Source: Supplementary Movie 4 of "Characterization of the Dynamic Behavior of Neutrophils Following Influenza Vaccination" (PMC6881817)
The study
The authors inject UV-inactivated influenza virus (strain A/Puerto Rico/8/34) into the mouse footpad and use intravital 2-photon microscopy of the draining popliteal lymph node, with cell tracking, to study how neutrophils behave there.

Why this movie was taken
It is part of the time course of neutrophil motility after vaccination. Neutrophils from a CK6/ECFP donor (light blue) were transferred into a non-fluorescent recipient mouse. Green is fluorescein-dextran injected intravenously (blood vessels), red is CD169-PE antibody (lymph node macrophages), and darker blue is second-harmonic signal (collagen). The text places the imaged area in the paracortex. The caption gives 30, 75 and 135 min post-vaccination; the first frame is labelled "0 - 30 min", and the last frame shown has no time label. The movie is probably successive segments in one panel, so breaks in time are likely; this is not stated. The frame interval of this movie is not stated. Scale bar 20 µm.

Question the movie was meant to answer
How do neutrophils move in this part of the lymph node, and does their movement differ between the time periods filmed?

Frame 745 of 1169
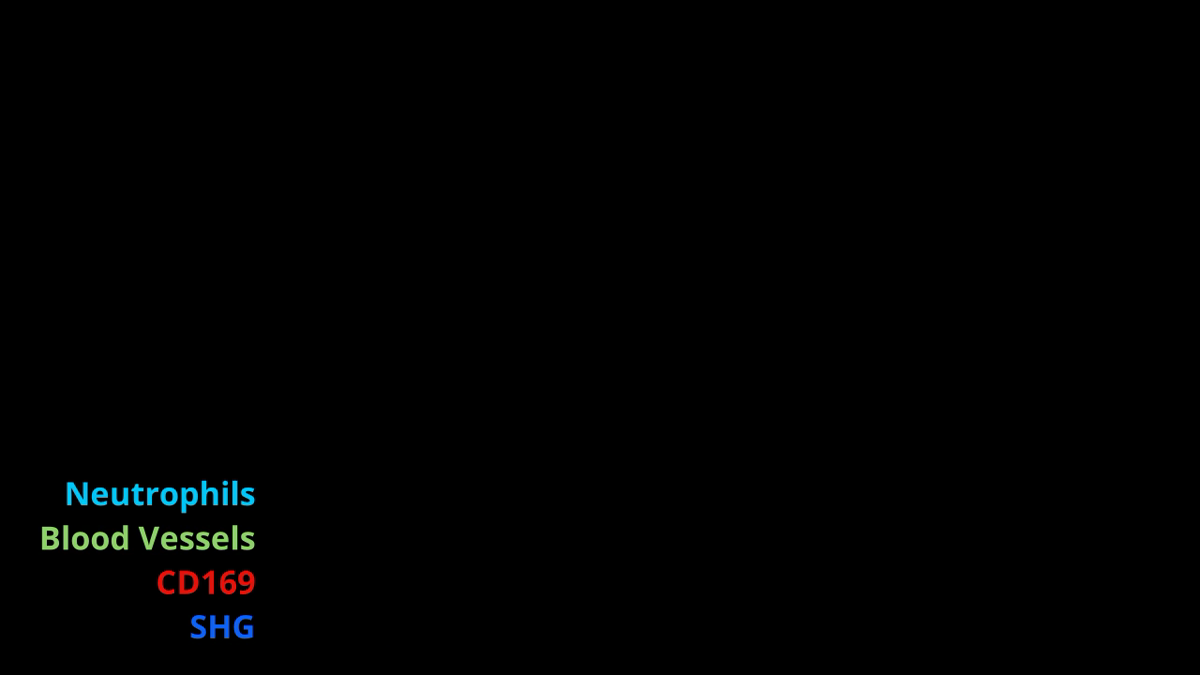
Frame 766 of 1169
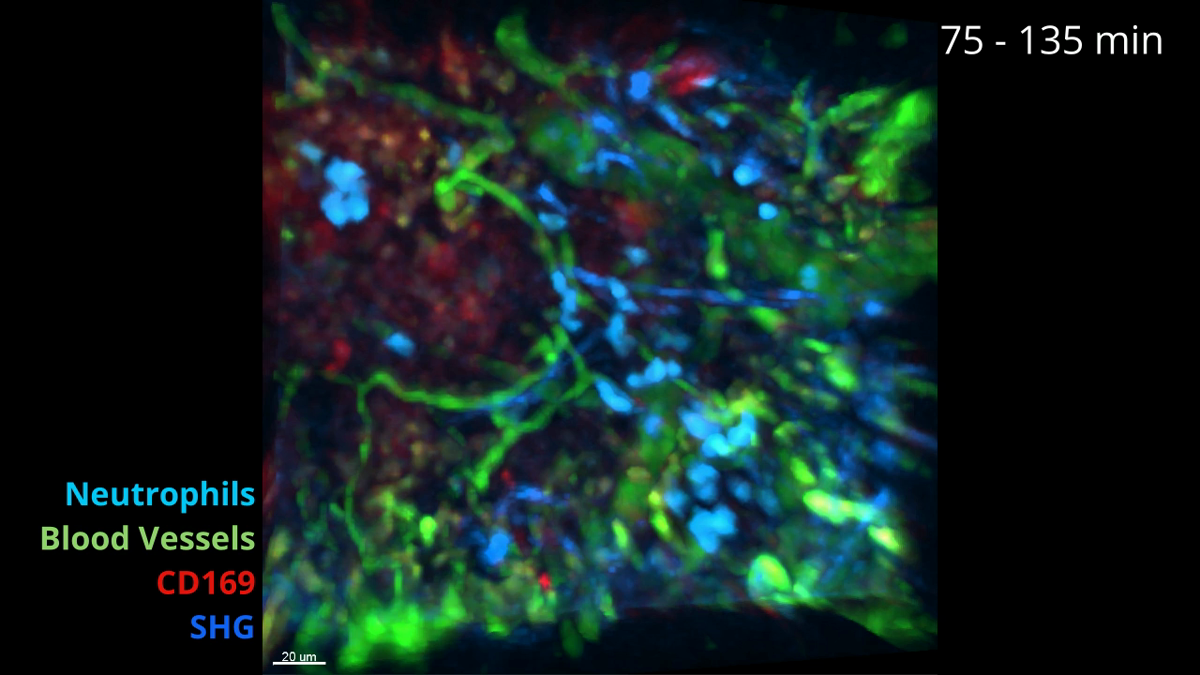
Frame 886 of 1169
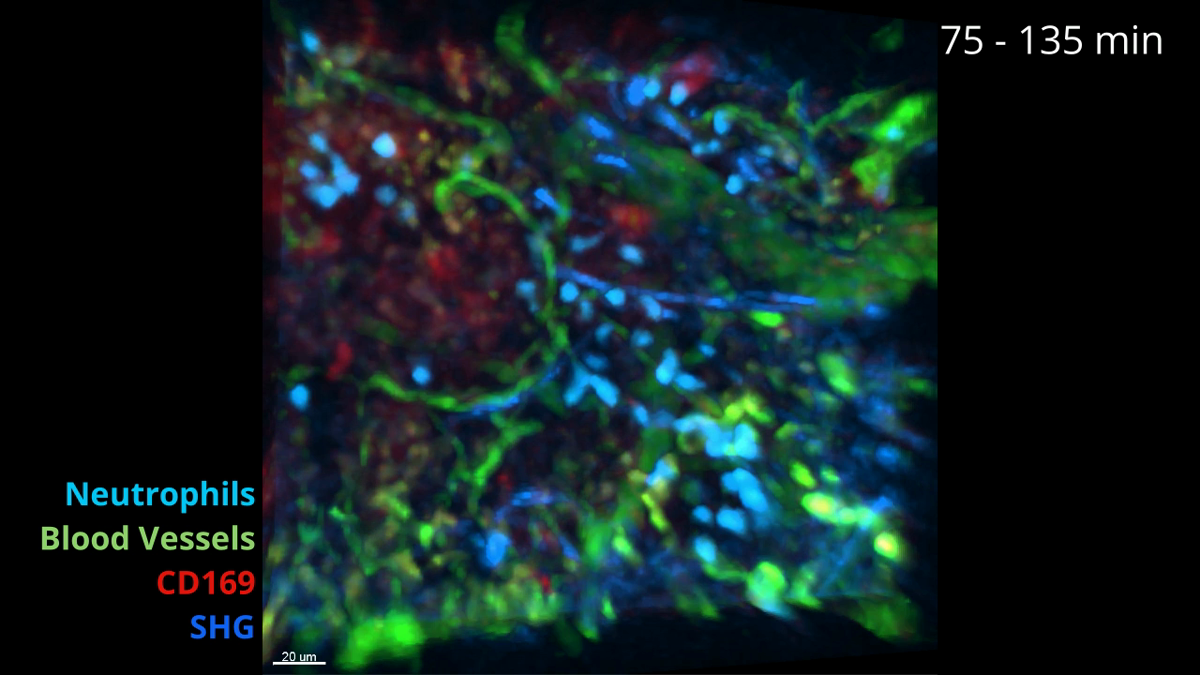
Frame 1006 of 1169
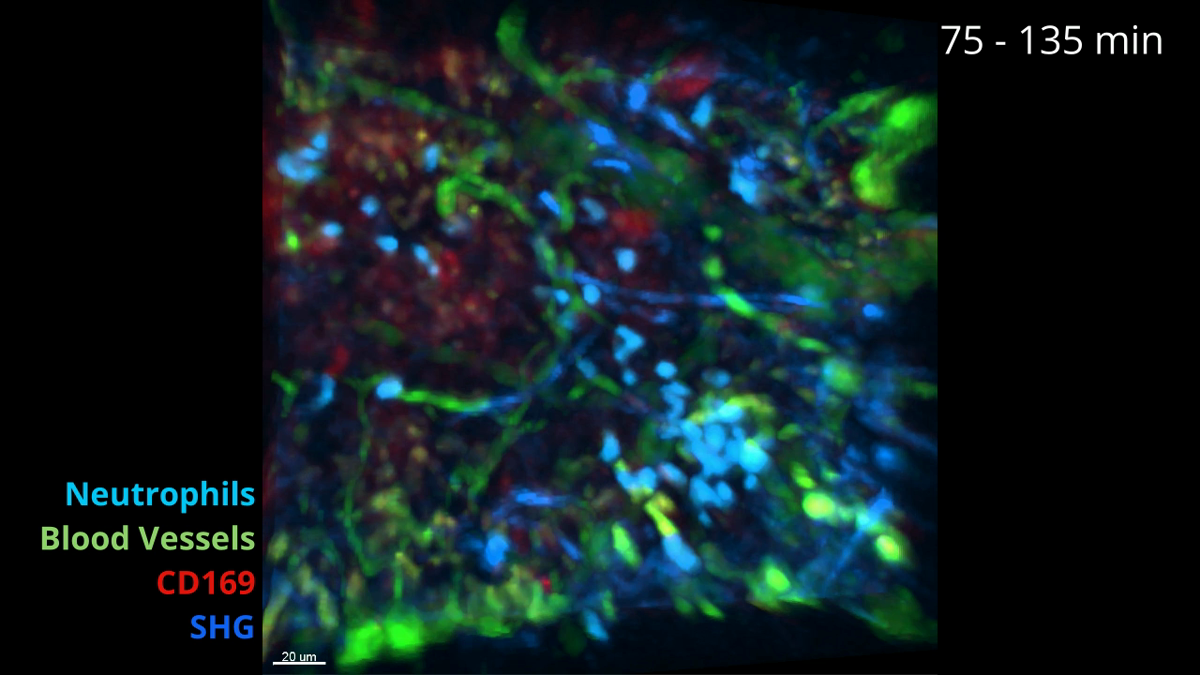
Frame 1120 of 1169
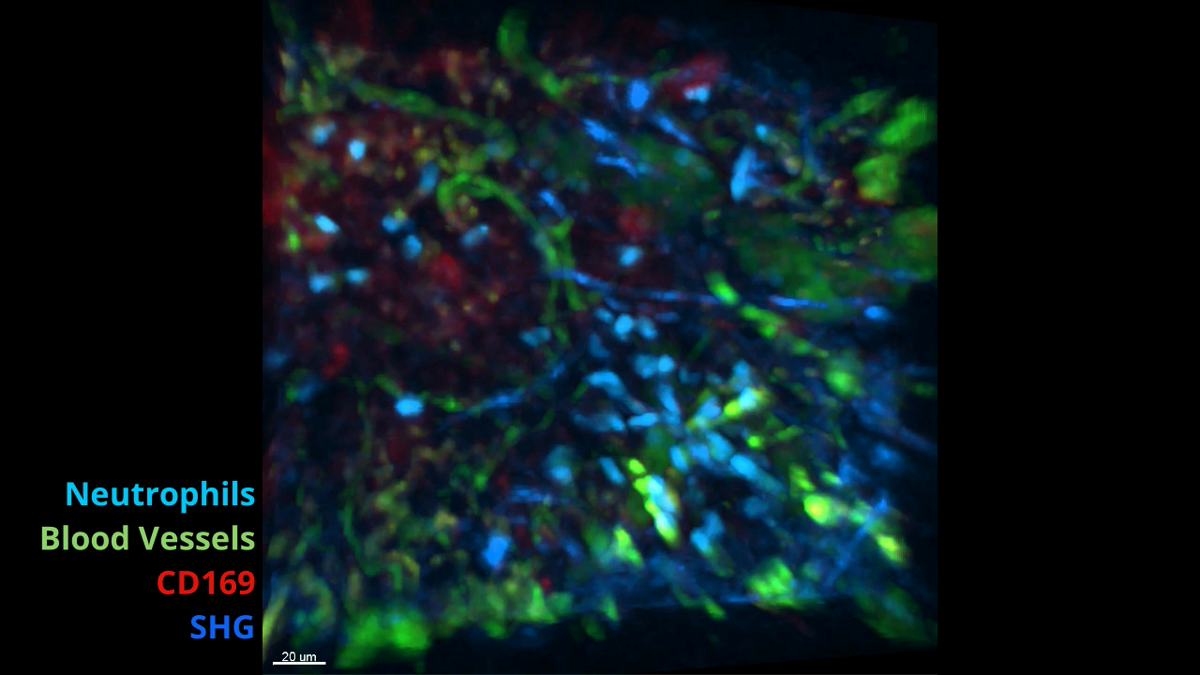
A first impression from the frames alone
Neutrophils converge into a swarm-like mass, tighten, then release within one segment. Seen: cells from the capillary side fill the gap (959-985) and form a many-lobed mass at 1006-1012. The mass compacts by about 1066 and its cells lie separate and spread out by 1120. The earlier measurements in the notes agree: inward displacements, then outward ones. Known: LTB4 relay drives swarming, and receptor desensitisation can end it. Inference: a small self-limiting swarm after an inactivated vaccine, with no live pathogen. The release phase is the least expected part, because the cells disperse while bright dextran bodies are still present.

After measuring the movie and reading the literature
A lasting neutrophil cluster briefly swells, then loosens
About two hours after vaccination one small clump of neutrophils in a mouse lymph node, already present when this part of the film starts, gains cells for some minutes and then loosens again, which fits the small short-lived swarms the authors describe and is no clear sign of a new shut-off process.

About two hours after an inactivated influenza vaccine, neutrophils crowd a patch of lymph node tissue next to dextran-bright cells. The first reader saw a swarm assemble, tighten and release. The pixels show one rise and fall of one cluster, not a swarm made and unmade.

The tests that matter most for the mechanism cannot be run on this movie: 3D tracking, receptor blockade and a PBS control. Those that could be run limit the claim. The cluster is already in the segment's first image (258 um2) and ends near that level. Its rise and fall (163 um2) is no larger than independent walkers produce (mean 189). Tightening by frame 1066 is not borne out: area peaks at 1005.

What is seen: over about 30 minutes of stable imaging, neutrophil area within 12 um rises from about 269 um2 at frame 957 to 410 at 1005 and falls to 234 by 1113. Tracked objects lean inward before the peak (-0.71 um/min) and outward at the end (+1.06), beyond a direction-scrambled null. When the null chooses its focus after the fact, as the reader did, such values arise in 4% and 1.3% of runs, and the inward value weakens to -0.52 with other windows. Among 10 foci picked alike, this one has the strongest inward lean, but others lean too. Crowding and persistence are firmer: both exceed all 120 matched simulations. I read this as a lasting cluster with turnover.

One other cluster in the segment dissolves, upper left. Of four other movies, one has small aggregates that come and go; its two large swarms grow or hold. The unvaccinated movie shows no cluster, though few cells are visible.

The cause is untested. Nothing here reports LTB4 or receptor state. The commentary I opened says GRK2 desensitisation arrests neutrophils and stabilises clusters, so dispersal is not that brake's expected sign. Nothing shows that the dextran-bright bodies attract the cells.

The source paper covers most of this. For this movie it reports migration towards a forming cluster, 60% swarming, and cells leaving one swarm for another target; its swarm example resembles this site. It gives resolution in about 30 minutes and likens its swarms to small transient ones. The supplementary figures add nothing on this cluster. Swarms to inactivated bacteria, and partial clearing after a laser-induced swarm, are in PMC4401519.

What remains new is one time course, with depth overlap and late dimming as further limits.

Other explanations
1. A discrete self-limiting swarm (LTB4 relay, then receptor desensitisation): about 8%. For: inward then outward bias. Against: cluster predates the convergence and returns to baseline, not to zero; pulse within chance; the commentary I read says GRK2 desensitisation arrests cells and stabilises clusters, and without it cells move between clusters, so dispersal is not its signature. No LTB4 or GRK2 readout.
2. Random fluctuation around a retaining niche, with no timed signal: about 12% as a separate cause. For: excursion 163 against null mean 189 um2; bias only at the 4% and 1.3% level once selection is matched, before allowing for 10 foci. Against: direction scramble.
3. Depth overlap in projection as sole cause: about 5%. Against: 30-min persistence and crowding above independent 2D overlap. Not excludable without z data.
4. Drift, splice or bleaching: excluded as main cause.

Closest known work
Nearest: PMC6881817 (opened), the source, same movie: clustering, swarming, leaving formed swarms, about 30 min resolution; lacks this cluster's time course.
PMC4401519 (opened, passages): mouse lymph node, inactivated S. aureus; swarms in medulla and interfollicular zone at 3-6 h; after laser damage a swarm partly clears about 1.5 h later. Same: swarms without live pathogen, and dispersal. Differs: stimulus and time scale.
PMC8648768 (opened), commentary on Kienle 2021: GRK2 desensitisation stabilises clusters; against the proposed mechanism.
PMC10777075 (opened, passages): late swarm phases; single cells hard to resolve in dense clusters in vivo.
PMC5604741 (abstract opening only): swarming at alum injection site.
Chtanova 2008: not opened; the id tried from memory was not in the collection.
Left as new: one time course of one cluster.

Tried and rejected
First radial test (3-min windows, random-focus null) left 3-11 windows per interval and almost no usable null foci; replaced by direction scrambling, then by a selection-matched null and 10 control foci. A mask of permanently bright pixels removed the cluster's own core (about 120 um2), so a check's observed values were discarded and redone. Drift, splice and bleaching rejected as main causes. Limits: short tracks (median 2 points); simulation assumes 5 um radius, 3.2 um/min, uniform 2D walkers, so it does not model tissue that confines cells; density 0.16 gave the same verdict.

